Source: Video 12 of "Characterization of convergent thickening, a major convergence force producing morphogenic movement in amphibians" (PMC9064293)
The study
The authors use explants, grafts and mechanical tests to study how the involuting marginal zone (IMZ, a ring of tissue that moves inside the embryo) behaves during gastrulation, compared with the neighbouring non-involuting marginal zone (NIMZ), which stays outside.

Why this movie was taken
It is a variant of a tissue affinity assay. Deep ventral IMZ plus NIMZ tissue, without its own epithelium, lies on BSA-coated glass, which blocks adhesion of the deep cells to the substrate. A patch of animal cap epithelium is laid across the NIMZ/IMZ boundary and held against the deep tissue by agarose-coated cover glass throughout. No perturbation or fluorescent marker is described. Single greyscale panel; in the matching figure the IMZ is below the boundary, NIMZ above. The darker patch is presumably the graft (the paper does not state its shade). Stage 10.25-15, 1 to 8.5 h after gastrulation onset, 3 min per frame; the file appears to show each frame about twice. Scale bar 100 µm.

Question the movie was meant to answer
How do the epithelial patch and the deep cells of the two regions behave over time when in contact?

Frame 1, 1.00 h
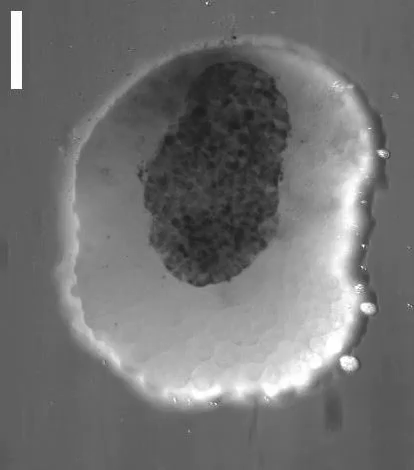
This is a two-tissue contest for one epithelium. The deep cells are yolk-rich mesenchyme from the ventral marginal zone, NIMZ toward the upper end and IMZ below, stripped of their own epithelium. With BSA blocking their grip on the glass, they can adhere mainly to each other and to the graft, a sheet of animal cap epithelium. In the embryo, the NIMZ spreads and thins beneath its epithelium during epiboly, while the ventral IMZ converges and thickens before it involutes. One plausible driver of that thickening is that IMZ deep cells come to favour contact with each other over contact with epithelium, which would raise the tissue's surface tension and round it up. The assay asks whether the two regions differ in their affinity for the same sheet.

At 1 h the graft is a coherent oval with a sharp border, lying mostly toward the NIMZ end and reaching down toward the IMZ. Its mottled cells are probably dark from melanin, varying from cell to cell. The deep tissue is still broad, with large, rounded cells loosely scalloping the IMZ margin and a few detached at the side. The NIMZ/IMZ boundary is not visible, and one frame cannot yet show any preference.

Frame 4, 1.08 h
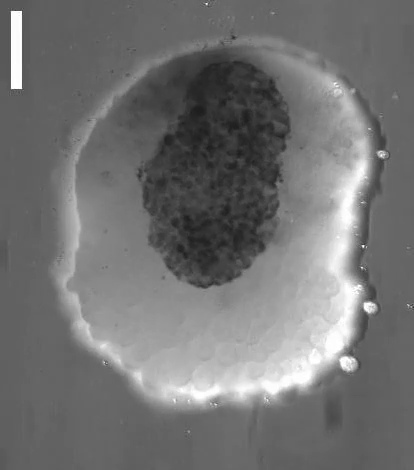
The deep tissue is already on the move while the epithelium waits. Over these five minutes the deep cells along both IMZ flanks creep roughly 3-8 µm toward the NIMZ, while NIMZ cells on one flank move a few micrometres the other way, and the shallow notch between the two streams sharpens. The notch probably lies near the NIMZ/IMZ boundary. In naked ventral explants of the same study IMZ cells engulf the NIMZ, so this may be the start of that behaviour, although tightening of a freshly cut edge, where BSA denies the cells a grip on the glass, could add to it.

The graft keeps its oval outline and its place. Its IMZ-facing edge sits at most a few micrometres further out, too little to call spreading. The epithelial cells stay together as one sheet, which fits intact cell-cell junctions, and the deep streaming at the flanks has not yet shifted it. The graft's mottling looks softer, but a small focus change could explain that.

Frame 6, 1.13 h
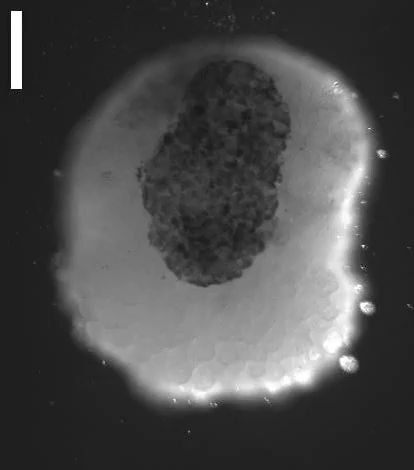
The contest for the epithelium is still undecided: over these three minutes the sheet neither spreads nor retracts. Its outline and its IMZ-facing edge hold to within a few micrometres, and individual heavily pigmented cells keep their places relative to their neighbours. The sheet is therefore not visibly rearranging internally, as expected if its junctions hold it together while contacts with the deep cells below are probably still forming.

The deep cells keep their neighbours too, with the same rounded cells near the IMZ end and the detached ones still beside it. Whether the flank cells keep creeping toward the NIMZ cannot be judged here, because illumination and focus changed and the bright rim and the notch look softer as a result. The graft's mottling is crisp again, which supports focus as the cause of its earlier softening.

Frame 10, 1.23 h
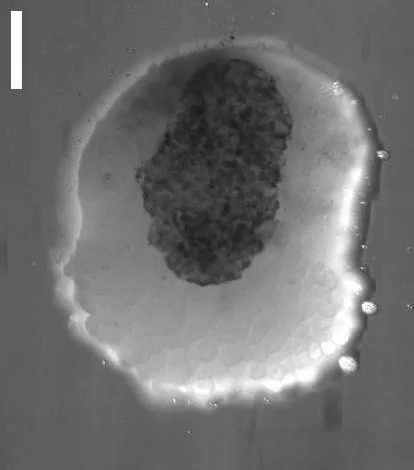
The epithelial sheet is still in its opening hold, but the deep tissue beneath it is not. Over these six minutes the sheet's outline shifts by no more than a few micrometres, and the pale wedge-shaped cell at its NIMZ-side edge keeps its neighbours, so the epithelium is neither spreading nor visibly exchanging cells. Any new adhesion to the deep cells beneath is probably still too weak, or too evenly balanced, to move it.

Along the IMZ flanks the deep cells go on streaming toward the NIMZ, by about 3-8 µm in the first three minutes on one flank and 1-3 µm on the other. The lighting has switched back to that of the first frames, and compared with those the notch is deeper, with the IMZ cells beside it bulging further out. The indentation is thus a real shape change, probably where IMZ cells crowd up against the NIMZ. Rounded cells still bulge from the IMZ flanks, and more bright ones show at the IMZ corner, perhaps loosening or simply better lit.

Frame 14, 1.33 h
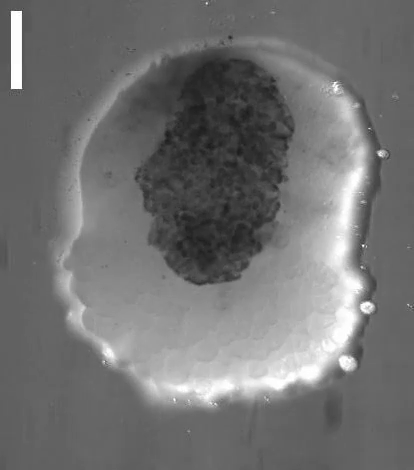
The epithelial sheet is still nearly at rest, but the first hint of asymmetry may be appearing. Over these six minutes its two flanks, on the NIMZ side of the sheet's middle, each move outward by about 2-3 µm, while its IMZ-facing tip stays put or slips back by a micrometre or two. The pale wedge-shaped cell stays at the edge with its neighbours, so any widening comes from cells flattening or being stretched with the sheet intact. This could be early spreading on NIMZ deep cells, but the cover glass flattening the sheet would do the same, so it is not yet a preference.

The deep tissue moves more clearly. Cells along one IMZ flank climb about 7-10 µm toward the NIMZ and those on the other about 3-4 µm, while the middle of the IMZ hardly shifts, so the flow runs along the free margin. At the NIMZ end, a few fine projections now roughen the previously smoother deep margin, possibly protrusions from deep cells. Rounded cells still bulge from the IMZ edge, the detached ones remain outside, and the IMZ has not clearly compacted.

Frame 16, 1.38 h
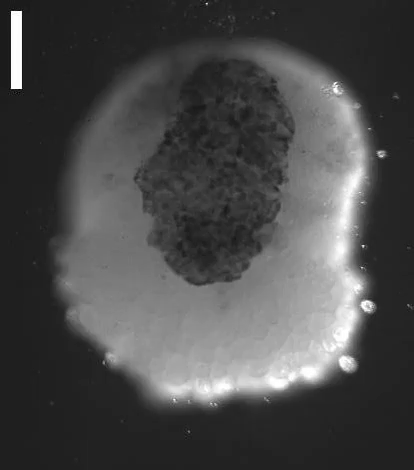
The epithelial sheet essentially holds its position over these three minutes, so the contest for it is still unresolved. The sheet's flank tip creeps outward by perhaps 1-2 µm while the opposite flank and the IMZ-facing end move by about a micrometre or less. This neither strengthens nor rules out the slight widening I noted at 1.33 h. The pale wedge-shaped cell and the paler cells on both flanks near the IMZ end keep their places, so the sheet is still behaving as one junction-linked layer, with no visible cell exchange or loss.

In the deep tissue, rounded cells still bulge along the IMZ margin and the detached ones stay outside. One bulging margin cell on the IMZ flank has climbed roughly 14 µm toward the NIMZ since 1.13 h, when the lighting was the same, close to 1 µm per minute. The fine projections I described at the NIMZ margin are no longer visible, but the lighting has dimmed abruptly and that edge is blurred, so they are not safe evidence of protrusive activity. The deep cells are therefore already generating movement, but their grip on the sheet, or the difference between regions, is probably still too small to drag it.

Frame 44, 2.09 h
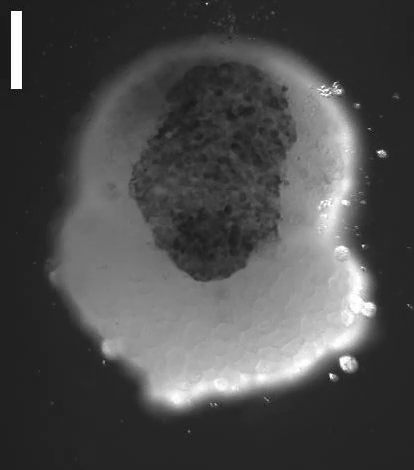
The deep tissue is resolving into two masses through a strong flow along its margins, and the epithelium is beginning to respond. Over about 43 minutes the IMZ deep cells on both flanks stream some 40-55 µm toward the NIMZ, while NIMZ cells on the flanks move about 10-30 µm toward the IMZ. Where the streams meet, the notch deepens by about 20 µm into a waist on one side, with a shoulder opposite. This probably marks the NIMZ/IMZ boundary. IMZ cells advancing around the NIMZ recall the engulfment reported for naked ventral explants of the same study, as expected if two masses differ in cohesion, though cut-edge healing could contribute.

The IMZ margin smooths as bulging cells settle in, and polygonal outlines show closely packed deep cells, although a few rounded cells remain at the corner and the opposite cut corner becomes sharper.

Over the NIMZ, one flank of the epithelium advances roughly 10-15 µm from about 1.7 h, supporting the widening suspected at 1.33 h. Over the IMZ, its edge narrows and its tip slips back about 5 µm, mostly near the end of the interval. That fits greater affinity for NIMZ. The tip retreats in the same direction as the deep cells just beyond it, so carriage remains possible there.

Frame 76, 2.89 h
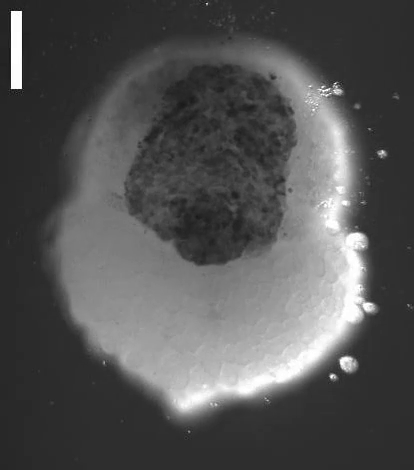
The epithelium is now withdrawing from the IMZ while keeping its hold on the NIMZ. Over about 48 minutes its IMZ-facing tip recedes steadily by roughly 20 µm. Its far edge over the NIMZ moves only a few micrometres, and toward the IMZ side its flanks widen by about 10 µm. Within the sheet, pigmented cells move apart across it by about 9% and together along its length by about 8%, so it is shortening and broadening with little change in area rather than sliding as a whole, and its dark cells look more crowded near the tip. That favours the weaker-affinity-for-IMZ reading from 2.09 h, though contraction of the sheet's own edge could contribute.

The IMZ deep cells meanwhile keep streaming toward the NIMZ along both flanks, but slower than before, by about 10-25 µm. The flank beside the waist draws in by about 20 µm, away from its detached cells, a rounded cell on the opposite side is absorbed into the margin, and the far margin fills outward by 10-15 µm, turning a scalloped edge into a smoother one with one lagging cut corner. This probably reflects strong cohesion minimising exposed surface. The waist has not kept deepening; it becomes shallower as the NIMZ flank and IMZ corner beside it retract. A rounded cell there shifts outward onto the surface, apparently extruded.

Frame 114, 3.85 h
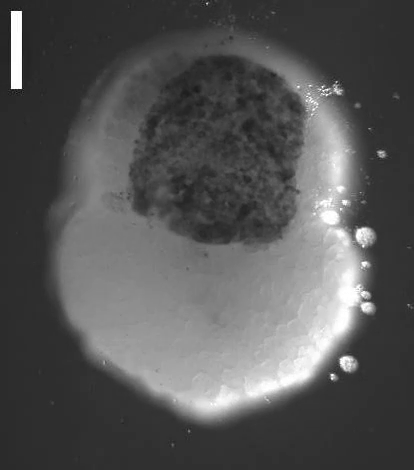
The epithelium keeps leaving the IMZ, and now shifts bodily toward the NIMZ while broadening over it. Its IMZ-facing tip recedes steadily by about 27 µm and changes from a tongue into a broad, blunt edge, which probably reflects tension shortening the boundary between sheet and IMZ. Its far edge was nearly still until about 3.2 h, then advances about 10 µm, and its cells move on average about 18 µm toward the NIMZ end. The NIMZ's free end extends by roughly the same amount as the far edge, so deep tissue may carry that part. The bare NIMZ beside the sheet does not follow, staying put or moving slightly the other way, so carriage cannot explain most of the movement. One flank also spreads some 10-15 µm over NIMZ whose margin does not advance.

The NIMZ and IMZ now meet at a clear groove on one flank, level with the sheet's lower corner, supporting the waist as their boundary. The flow of IMZ cells toward the NIMZ stops on both flanks between about 3.2 and 3.8 h, and the leading IMZ shoulder at the groove begins to move back, so any engulfment of the NIMZ has stalled. The IMZ's lagging corner blunts and shifts along the margin, consistent with surface tension, although its neighbouring flanks remain fairly straight. At the opposite side of the waist, the apparently extruded cell moves about 10 µm farther out. A few dark specks appear over the vacated IMZ, possibly shed epithelial fragments.

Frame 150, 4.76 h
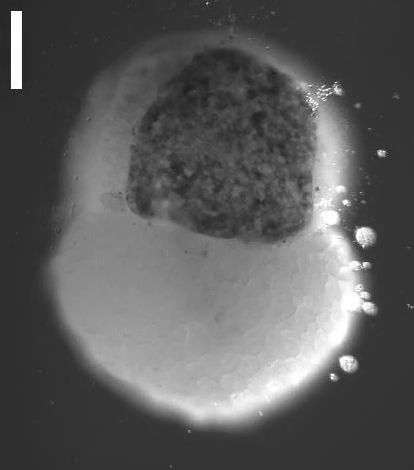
The epithelium's retreat from the IMZ has nearly stalled as its edge comes to lie close to the NIMZ/IMZ boundary, as expected if the sheet stops where the NIMZ favours contact with it. The lowest part of the edge barely moves, though the adjoining stretch on one side draws back about 12 µm. Meanwhile the sheet broadens over the NIMZ: one flank advances roughly 15 µm, while the opposite flank moves only a few micrometres. The far end advances about 7 µm. Pigmented cells move apart across the sheet by about 12% with no shortening along it, so the sheet is now gaining area, probably by its cells flattening. Since the neighbouring NIMZ flank does not advance with the sheet, carriage by the deep tissue cannot explain this sideways spreading.

The IMZ cells on both flanks now drift back about 10 µm, away from the NIMZ they had been climbing around. Naked ventral explants of the same study are reported to go on engulfing without reversal, so an epithelium attached to the NIMZ may be what blocks the advance here, but this movie does not test that. The IMZ rounds further: its lagging corner and straight flanks merge into a broad arc as the far margin moves out by about 5-18 µm, and sharper shoulders form beside the NIMZ. This supports high cohesion, although one rounded cell newly emerges at its margin. Dark specks stay put over the vacated IMZ while the nearby sheet edge withdraws, so they may be left-behind material, on the cells or on the glass.

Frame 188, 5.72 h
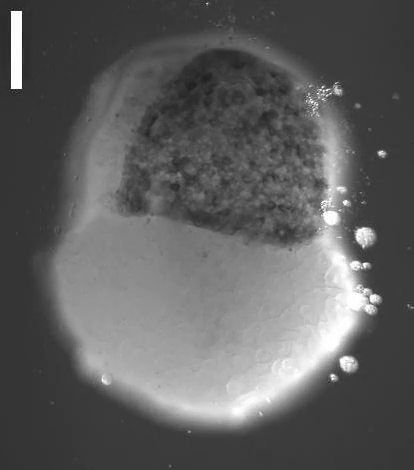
The epithelium is now spreading along the NIMZ on both sides, instead of mainly one, while its IMZ-facing edge settles against the tissue boundary. One flank steadily advances about 13 µm, and the opposite lower corner about 10 µm, but the far end hardly moves. The middle of the IMZ-facing edge draws back roughly 5-10 µm while its lowest corner holds, turning a convex edge into a nearly straight, oblique line between the two grooves. The sheet probably gains contact with NIMZ cells while shortening its interface with IMZ. The NIMZ flank beside the faster edge stays put, again arguing against passive carriage.

The IMZ deep cells nearest the NIMZ on both flanks move back by roughly 15-28 µm, faster than before, and the groove on one side deepens, so the two deep tissues stay distinct and the earlier advance of IMZ around the NIMZ is being undone. The IMZ does not round further: a blunt corner develops on its far margin, a rounded cell is visible beside the margin from about 5.2 h, and several surface cells become more rounded. Some deep cells may be loosening locally, so the mass is less uniformly cohesive than I implied at 4.76 h.

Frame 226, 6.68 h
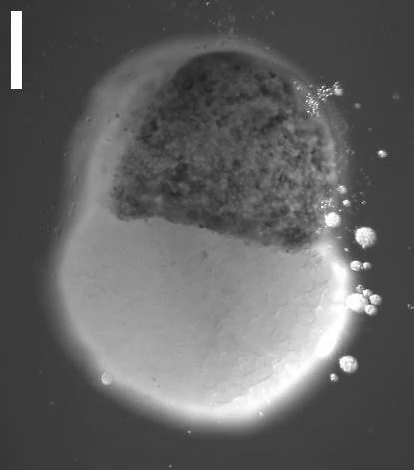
The epithelium has stopped withdrawing from the IMZ and is now mostly widening over the NIMZ. Both flanks advance by up to roughly 10 µm, most near the IMZ side, and the sheet now reaches almost to the NIMZ margin on one side, while that margin itself barely moves. This again favours active spreading over carriage by the deep cells. The far end does not advance. The IMZ-facing edge holds its straight, oblique line and lengthens toward both grooves as the sheet's corners spread, so the shortening of the IMZ interface I inferred at 5.72 h has not continued. The sheet probably still gains NIMZ contact but stops where IMZ contact becomes less favourable.

On one flank the IMZ deep cells keep moving back from the NIMZ, by about 20-25 µm, while on the other this return has slowed to a few micrometres. The IMZ resumes rounding: both flanks draw in slightly, leaving neighbouring detached cells outside, and the blunt corners merge into a smoother arc. Rounded surface cells flatten into the mass, so the local loosening I suggested was at most temporary, and strong cohesion looks more likely. The groove persists on one side but becomes shallower on the other as the IMZ shoulder retracts.

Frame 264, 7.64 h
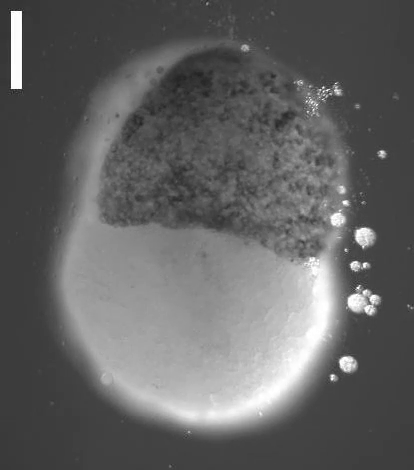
The epithelium continues to gain NIMZ surface while its edge against the IMZ bends into an arch. Both flanks advance steadily, by about 15-20 µm. On one side the NIMZ margin stays put, which supports active spreading. On the other, sheet and margin move out together, carrying an attached rounded cell about 7 µm, so carriage or joint flattening contributes there. Pigment looks more dispersed near that flank, perhaps as cells stretch and thin.

The middle of the IMZ-facing edge holds, but both corners advance by roughly 10-15 µm toward the IMZ. This corrects my view at 6.68 h of a fixed, straight limit. The sheet probably follows NIMZ tissue shifting along the flanks, although local spreading onto IMZ cells is possible because the boundary beneath is hidden.

The IMZ narrows mainly on one flank, which withdraws steadily by about 20 µm from the detached cells. The groove there flattens, and the two masses merge into a smoother outline, suggesting whole-explant rounding alongside IMZ cohesion. Granular material appears at that corner, possibly from a broken cell.

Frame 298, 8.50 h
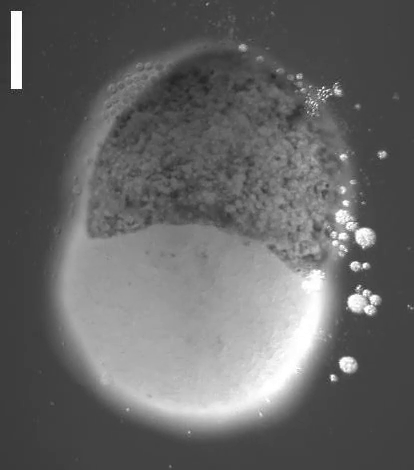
The epithelium keeps spreading along the NIMZ flanks and ends the recording still excluded from most of the IMZ. One flank advances about 15 µm while the neighbouring NIMZ margin hardly moves, again favouring active spreading. Both corners also extend roughly 12-18 µm toward the IMZ while the middle of the edge holds, deepening the arch. One corner now lies level with the groove, supporting the idea that the sheet follows the tissue boundary there. At the other, local spreading onto IMZ remains possible.

The IMZ changes little: one flank draws in by about 10 µm, but its far end holds and the opposite flank fills out slightly, spreading over the rounded cell at its margin. This is a late adjustment of an already rounded mass rather than continued compaction.

The NIMZ edge now loosens. Small round bodies, about 10 µm across, accumulate on the uncovered flank from about 7.8 h, joining two that lay beside the sheet since about 7.2 h, and others appear along the opposite margin from about 8.1 h. They are probably rounded or shed cells, though they are smaller than most deep cells and late damage could produce them. Bright material at the sheet's corner also grows, supporting local cell breakdown.

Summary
The epithelium behaves as one cohesive sheet over two deep tissues that treat it differently, and both deep tissues move too. From 1.0 to about 1.4 h the sheet hardly moves, but IMZ deep cells already stream along both flanks toward the NIMZ. By 2.09 h they have moved some 40-55 µm more, NIMZ flank cells have moved the other way, and a waist separates the two masses. The sheet then widens over NIMZ while its tip leaves the IMZ, withdrawing until about 3.9 h and then nearly stalling at the apparent tissue boundary. The tip retreats about 75 µm in all. Between about 3.2 and 3.8 h the IMZ flank flow stops and then reverses, continuing back until about 6.5 h. By 5.72 h the sheet's IMZ-facing edge is a nearly straight, oblique line. The sheet goes on spreading over NIMZ, often past a stationary deep margin. Between 1.0 and 8.5 h it widens from about 190 to about 320 µm and gains roughly half its area, and its corners advance to form an arch. Meanwhile the IMZ loses its corners, lengthens away from the NIMZ by about 30 µm, and later narrows on one flank, leaving detached cells behind. This fits IMZ deep cells favouring contact with one another, and NIMZ deep cells accepting epithelial contact, although cut-edge healing may contribute to the rounding.

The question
The movie answers the behavioural question clearly, but the cause only partly. The epithelium withdraws from the IMZ and spreads over the NIMZ, while IMZ deep cells round up. The frames at 2.09 and 2.89 h show the withdrawal beginning, 5.72 h shows the sheet largely confined to NIMZ, and 8.50 h shows further spreading with most IMZ still bare. Lower IMZ affinity for epithelium is the simplest reading. Carriage by the NIMZ is not enough: around 3-4 h the sheet moves about 18 µm toward the NIMZ end while the bare NIMZ beside it stays put. Contraction of the sheet's edge and its initial position mostly toward NIMZ could contribute. In a companion movie on fibronectin, strips of the same epithelium crossing both regions also narrow over IMZ and widen over NIMZ, which makes initial position an unlikely sole cause. The tissue boundary is unlabelled, so limited spreading onto IMZ at one corner remains possible. This is one explant, without a uniform-tissue control.

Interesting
1. The epithelium responds only after a lag, moving clearly by 2.09 h, although the deep cells are moving from the first minutes. IMZ affinity may change with developmental time, or contacts with the sheet may simply need time to mature. The lag is clear, its cause uncertain. Grafting fresh epithelium onto explants of different ages would separate these.

2. IMZ cells first advance around the NIMZ flanks, then turn back from about 3.2-3.8 h. Naked ventral explants in the same study are reported to engulf without reversal, so epithelium on the NIMZ may remove the advantage of covering it. I am confident of the reversal, not of its cause. Comparing matched ventral explants with and without the graft, with IMZ cells labelled, would test it.

3. The sheet's IMZ-facing edge straightens, then arches while its middle holds. This could reflect tension along the interface, followed by corners tracking NIMZ that shifts along the flanks. I am moderately sure of the tracking at one corner, less at the other. Labelling NIMZ cells would test it; laser cutting the edge and imaging actomyosin would test tension.

4. Small round bodies gather on the uncovered NIMZ flank, two by about 7.2 h and many from about 7.8 h, and at the opposite margin from about 8.1 h. NIMZ cells without epithelial cover may lose cohesion, though late damage is equally plausible. Confidence is low. Membrane and viability dyes, comparing fully covered with bare NIMZ, would distinguish these.

